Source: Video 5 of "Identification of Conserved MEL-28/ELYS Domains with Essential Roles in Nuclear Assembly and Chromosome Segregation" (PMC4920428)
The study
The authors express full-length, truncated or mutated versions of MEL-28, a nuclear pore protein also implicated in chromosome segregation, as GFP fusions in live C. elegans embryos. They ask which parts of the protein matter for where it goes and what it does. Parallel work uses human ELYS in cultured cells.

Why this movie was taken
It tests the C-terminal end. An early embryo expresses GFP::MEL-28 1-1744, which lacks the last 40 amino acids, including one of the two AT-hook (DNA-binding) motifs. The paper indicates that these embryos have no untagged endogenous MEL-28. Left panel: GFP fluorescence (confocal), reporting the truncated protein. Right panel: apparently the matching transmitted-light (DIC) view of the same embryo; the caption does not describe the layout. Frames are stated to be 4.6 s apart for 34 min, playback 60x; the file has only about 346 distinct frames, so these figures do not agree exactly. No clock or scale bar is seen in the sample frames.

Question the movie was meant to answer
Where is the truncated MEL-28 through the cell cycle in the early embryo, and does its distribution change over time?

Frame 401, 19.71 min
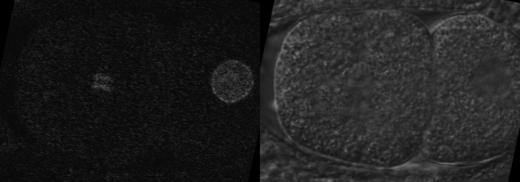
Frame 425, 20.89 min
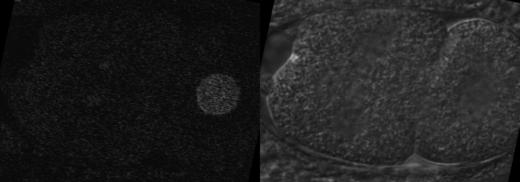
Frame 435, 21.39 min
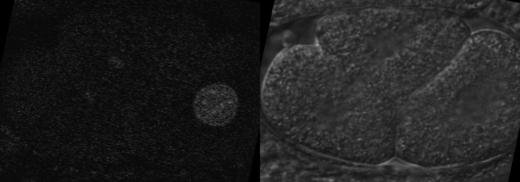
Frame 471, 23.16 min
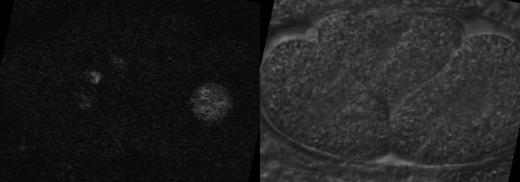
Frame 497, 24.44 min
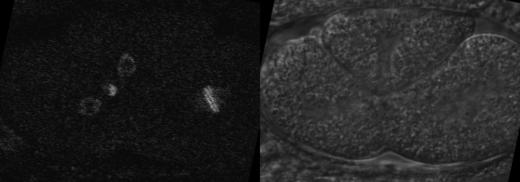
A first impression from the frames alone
P1 enters anaphase unusually late relative to AB. Seen: AB starts anaphase near 19.7 min and P1 just after 25.2 min, a lag of about 5.6 min. Measured from zygote anaphase (about 5.4 min), AB takes about 14.5 min and P1 about 20 min. The notes report lags near 3 min in two full-length embryos from the same paper. Established: P1 normally divides after AB, and replication problems can lengthen this lag through ATL-1/CHK-1, which acts more strongly in P1. Inference: losing the last 40 residues, with one AT-hook, may subtly impair replication, import or nuclear maturation, and P1 may be the sensitive readout. P1 keeps a dark-centred rim until about 17 min, so most of the extra time probably falls in interphase. Only one embryo was filmed, and temperature or unlabelled recording pauses could contribute.

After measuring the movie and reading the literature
Losing one AT-hook may delay germline precursor division
In the one worm embryo filmed (1 of 1) whose nuclear pore protein MEL-28 lacks its last 40 residues, the germline precursor cell P1 began separating its chromosomes about 5.7 minutes after its sister AB, longer than in 4 of 4 control embryos (2.1 to 3.25 minutes), but one embryo cannot show that the missing residues are the cause.

The tests that would show a cause, replicate embryos at one temperature, a replication marker and checkpoint depletion, cannot be run on these files. What follows is one embryo.

In normal two-cell C. elegans embryos AB divides about 2.5 minutes before P1, the germline precursor, and replication trouble or DNA damage widens the gap. In the 1-1744 embryo the zygote enters anaphase near frame 108.5, AB near 398.5 and P1 near 514. The lag is 341 s and P1 takes 1.40 times as long as AB. The lag was shorter in 4 of 4 full-length or heterozygous controls (2.1 to 3.25 minutes, one of them estimated out of focus) and longer in 1 of 1 embryo lacking both AT-hooks (about 7.9 minutes). So the first reader's observation stands.

Three results hold the interpretation back. An embryo from a deletion line with only 1% lethality reached 4.4 minutes and a ratio of 1.30. Against the two full-length films, P1 is only 58-79 s late while AB is 67-127 s early. And the paper's table times cytokinesis rather than anaphase, so the comparison with it is approximate. By that table, P1 (1198 s) matches embryos lacking both hooks (1199 s), but AB (857 s) is closer to controls (829 s) than to them (776 s).

P1's nucleus reaches 95% of its full radius at 13.3 minutes after zygote anaphase, later than in 3 of 3 controls measured (8.2 to 9.95), and begins to shrink later than in 3 of 3. This suggests the extra time falls before nuclear breakdown, but the shrinkage-to-anaphase interval varied from 1.75 to 3.45 minutes among controls, so it is a rough marker. The reader's argument from the dark-centred rim is not supported: the rim-dominant pattern ends within or just after the full-length range, although the heterozygous control changed much earlier. Poor import is not shown, and checkpoint involvement is untested here.

The source paper already plots this kind of delay for loss of both AT-hooks and partly relieves it with atl-1 depletion. For 1-1744 I found only localisation and 65.9% lethality. Other work shows P1 to be especially delayed by replication stress. I rate a weaker version of the known effect at about 50% and ordinary variation at about 40%. What is left as new is a single timing that suggests, without showing, that the last AT-hook region alone affects P1. Timing ten or more 1-1744 embryos beside full-length siblings would decide it.

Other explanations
1. Embryo-to-embryo or mounting variation (about 40%). For: n = 1; S3 bottom, from a 1% lethality line and similarly lying against other tissue, has lag 264 s, ratio 1.30. Against: 341 s exceeds 4 of 4 controls and that embryo.
2. Mostly early AB rather than late P1 (about 5%). For: AB 67-127 s earlier than both full-length embryos. Against: AB is within 1 SD of the Table 2 control (829 +/- 33 s), while P1 is 2.6 SD later than that table's control.
3. Clock or recording artefact (about 3%). For: stated interval disagrees with frame count; jump at f427. Against: ratio is clock-free; missing frames shorten the apparent lag. AB daughters looked smaller than in S9 at 3.5 min (radius 8.0 vs 12.6 px), but focus and scale are uncontrolled.
4. Longer P1 mitosis (about 2%). Against: shrinkage-to-anaphase 2.0 min, within the control range 1.75-3.45.

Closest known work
PMC4920428 (opened, source): nearest. Same protein, cell and type of delay after loss of both AT-hooks, partly atl-1 dependent. What is left as new: a single untested timing for the construct lacking only the last 40 residues.
PMC5058509 (opened, passages): replication stress delays P1 more than AB through the ATR pathway; no mel-28 passage was returned.
PMC2660272 (opened, passages): P1 particularly delayed on depletion of replication factors, ATL-1/CHK-1 dependent; different genes.
PMC4521082, PMC9296133 (search results only, not opened).

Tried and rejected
Rim-to-interior switch as a sign of longer interphase: within or only slightly later than the full-length range, not supported. Prolonged P1 mitosis: not supported. Recording gap as cause: would act the other way. Absolute nuclear size across movies: not used, pixel scales unverified. P1 segmentation in S3 bottom and S10 bottom was unstable, so nuclear growth there was not used; the growth comparison therefore lacks the viable-line embryo. AB timing in the S4 homozygote: not scorable.

